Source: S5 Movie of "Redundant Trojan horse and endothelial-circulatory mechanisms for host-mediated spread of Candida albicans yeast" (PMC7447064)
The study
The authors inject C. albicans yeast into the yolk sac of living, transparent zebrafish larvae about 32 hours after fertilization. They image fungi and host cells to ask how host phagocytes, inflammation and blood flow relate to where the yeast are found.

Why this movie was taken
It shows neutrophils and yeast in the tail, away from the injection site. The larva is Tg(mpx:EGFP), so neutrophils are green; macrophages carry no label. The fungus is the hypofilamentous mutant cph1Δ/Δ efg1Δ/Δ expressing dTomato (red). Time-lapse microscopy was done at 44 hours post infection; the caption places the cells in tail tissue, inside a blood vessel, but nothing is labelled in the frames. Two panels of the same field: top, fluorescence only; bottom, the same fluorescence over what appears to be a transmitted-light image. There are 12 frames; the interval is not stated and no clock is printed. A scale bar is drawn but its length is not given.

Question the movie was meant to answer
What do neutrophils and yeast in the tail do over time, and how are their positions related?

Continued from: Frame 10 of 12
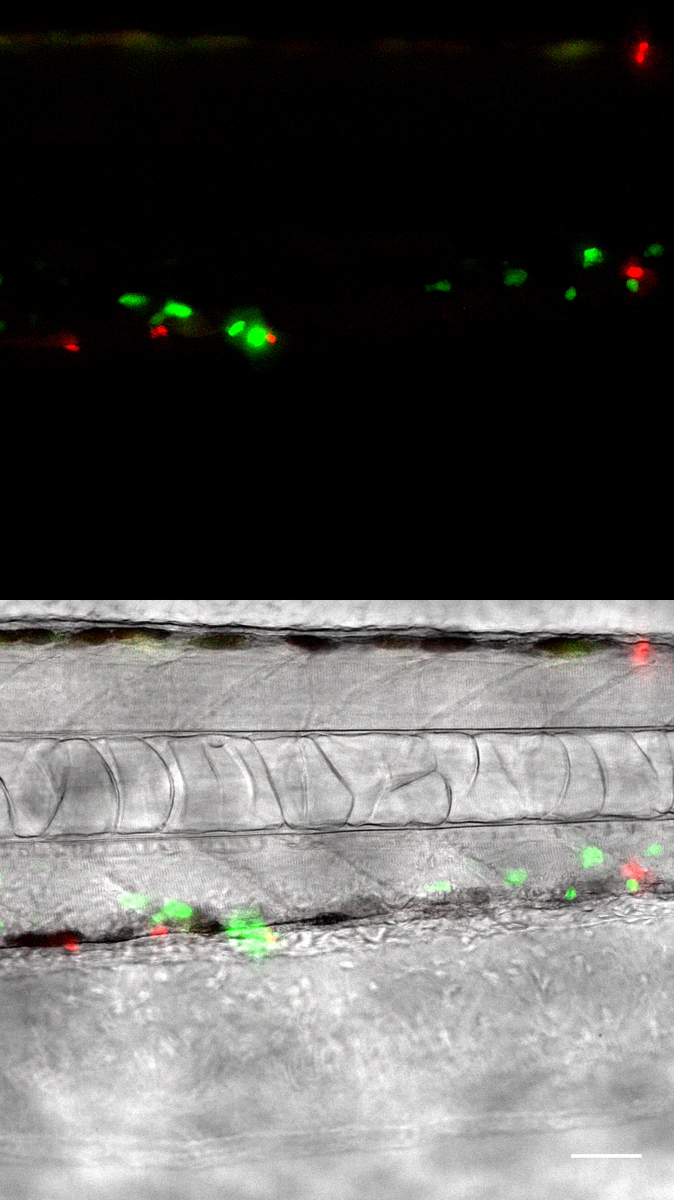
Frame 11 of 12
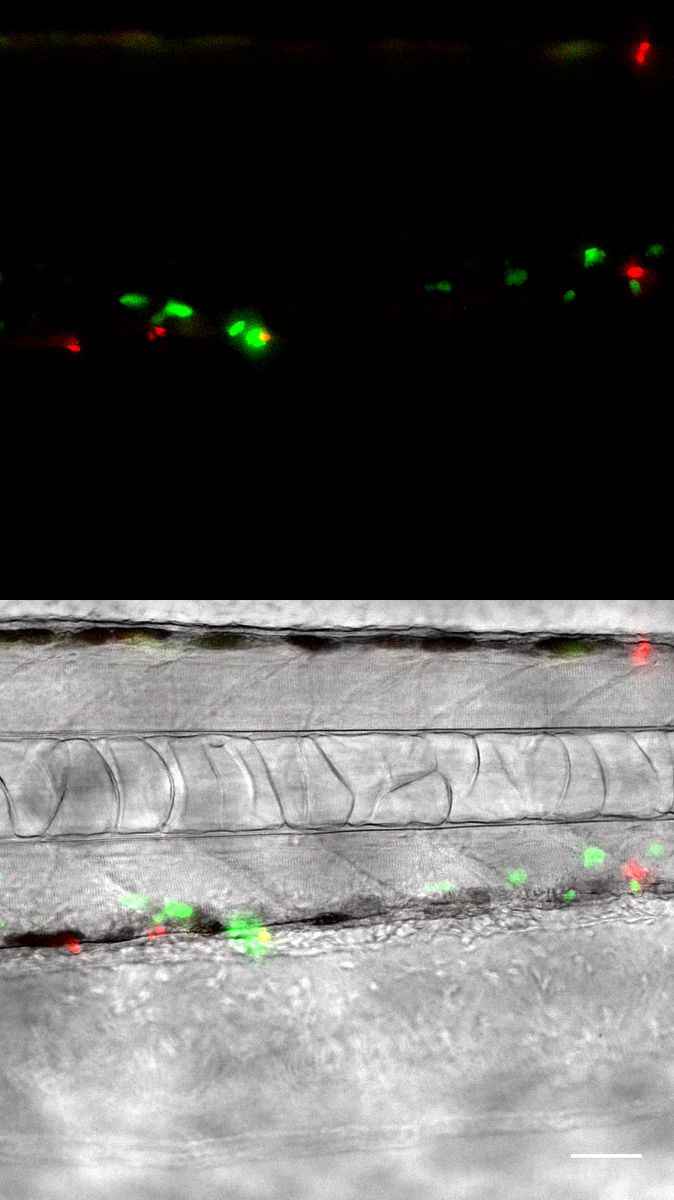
The bright neutrophil has kept its hold on the yeast, and the yeast now appears to be drawn toward the cell. The neutrophil body has scarcely moved since the last frame, while the dTomato spot has shifted inward from its margin by roughly two-thirds of the spot's own width and now coincides strongly with mpx:EGFP. This is the yeast's largest single step so far. It had only crept before, mostly ventrally, and the earlier overlaps arose mainly because the neutrophil crawled over it. Inward movement of the target is what a neutrophil pulling on adherent fungus would produce, probably through actomyosin traction or a closing phagocytic cup.

This revives uptake as a possibility after the separation in frames 7–8, but the displacement is small. An unlabelled macrophage could instead be moving its yeast beneath or above the neutrophil, and depth is not resolved.

The neighbour has not joined in. Near the largest yeast cluster, the small rounded neutrophil at its edge and another ventral neutrophil have both dimmed more than the rest, so they may be moving out of focus. The other yeast clusters show only slight shifts or shape changes.

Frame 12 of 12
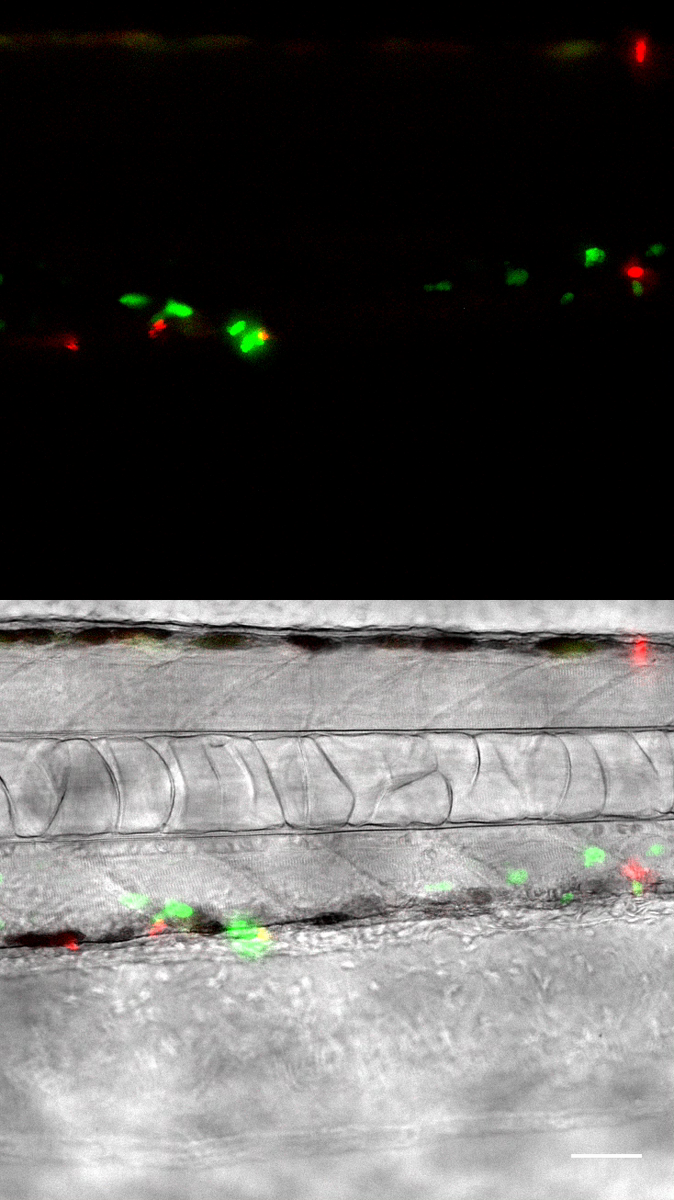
The bright neutrophil is elongating again and shifting its bulk away from the yeast while keeping contact at one end. Its rounded mpx:EGFP body has become oblique, with a short lobe still overlapping the dTomato spot, probably as the cell repolarises while one end remains attached. The yeast has barely moved this time. It keeps the place it took at frame 11, about its own width nearer the cell than at frame 10, so local pulling remains possible, but it has not followed the cell body. The movie ends with contact but no demonstrated uptake.

Beneath the neutrophil with the thin extension, the yeast cluster, which had come to lie just short of that process, has moved back up against it while the neutrophil body stays put. The neutrophil could be pulling it, or an unlabelled macrophage carrying the yeast could be moving. The two neutrophils near the largest cluster have dimmed further, probably by moving out of focus.

Over the whole movie, one neutrophil crosses, leaves and returns to slowly shifting yeast, others stay beside clusters, and some yeast has no neutrophil nearby. Proximity here therefore reflects variable, often reversible encounters, with no sign of collective recruitment or of neutrophils transporting yeast over distance.

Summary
In the tail of this larva, at 44 hours post infection, mpx:EGFP neutrophils and compact dTomato yeast share a ventral band near the main axial vessels. The frame interval is unknown, so times are frame numbers. Neutrophils generally move by cycles of actin-driven protrusion, rear contraction and repolarisation. One bright neutrophil shows the visible side of this cycle. It crawled onto a small yeast cluster (frames 1–3), drew in its rear over it (4), continued off the far side in the same direction (5–6), separated and rounded up beside a neighbour (7–8), then reversed and returned (9) and kept contact to the end (10–12).

The yeast moved much less than the neutrophil but was not fixed. It crept ventrally by about its own width by frame 10, even while no neutrophil overlapped it, then shifted toward the neutrophil by roughly its own width over frames 10–12. The field's slight opposite drift does not explain the second shift. Local pulling is possible, although uptake and long-distance transport are not shown. Most other neutrophils stayed near their starting positions, some beside yeast. No extra neutrophils gathered, and no filaments were seen.

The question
The movie answers this partly. Neutrophils and yeast occupy the same ventral band, and three of the four ventral clusters have a neutrophil close by throughout. Their positions are not strictly linked: one ventral cluster and the dorsal yeast have no adjacent neutrophil. Frames 1–6 show approach, overlap and passage, frames 7–8 separation, and frames 9–12 renewed contact, so at least one association is reversible. The neutrophil with the thin extension also lost its overlap with its cluster (7–11) and regained it (12) when the yeast moved back.

A bordered channel beneath the pigmented ventral margin is packed with refractile bodies that are rearranged in every frame, while the tissue around it barely changes. It is probably a vein with flowing blood cells, although gut movement could look similar. The bright neutrophil and its yeast lie at its upper border or within it, so if blood is flowing there they are probably adherent. The movie cannot show whether they are truly inside, whether overlap is engulfment, whether macrophages hold the yeast, or how the yeast arrived. One repeatedly engaging cell cannot establish chemotaxis.

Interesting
1. The bright neutrophil passed over the yeast, then turned back to it from the other side (frames 5–9), and the yeast shifted afterwards. This could be failed uptake followed by pulling, or contact with a macrophage holding the yeast. In other zebrafish fungal infections, neutrophils hand engulfed spores to macrophages through tethered contacts (PMC6746390), so an unlabelled partner matters. I am confident of the return, less so of the pulling. Fast confocal stacks with labelled macrophages and neutrophil actin would test it.

2. The neutrophil beside the largest ventral cluster moved along the cluster's edge, and it and another ventral neutrophil nearby lost about two-thirds of their signal by frame 12, mostly after frame 9. Most other neutrophils lost far less, so bleaching alone does not explain it. They are probably leaving the focal plane, perhaps crawling around the yeast or along a vessel. I am confident of the dimming, less so of its cause; three-dimensional tracking with an endothelial label would show where they go.

3. Yeast at the dorsal edge stayed in place without a nearby neutrophil, although its outline narrowed and briefly resolved into two bodies (frames 10–11). It could be lodged in a dorsal vessel or held by an unlabelled macrophage. I am confident of the position, not the cause. Vessel and macrophage reporters, followed by macrophage depletion, would test whether this site depends on carriers or blood flow.

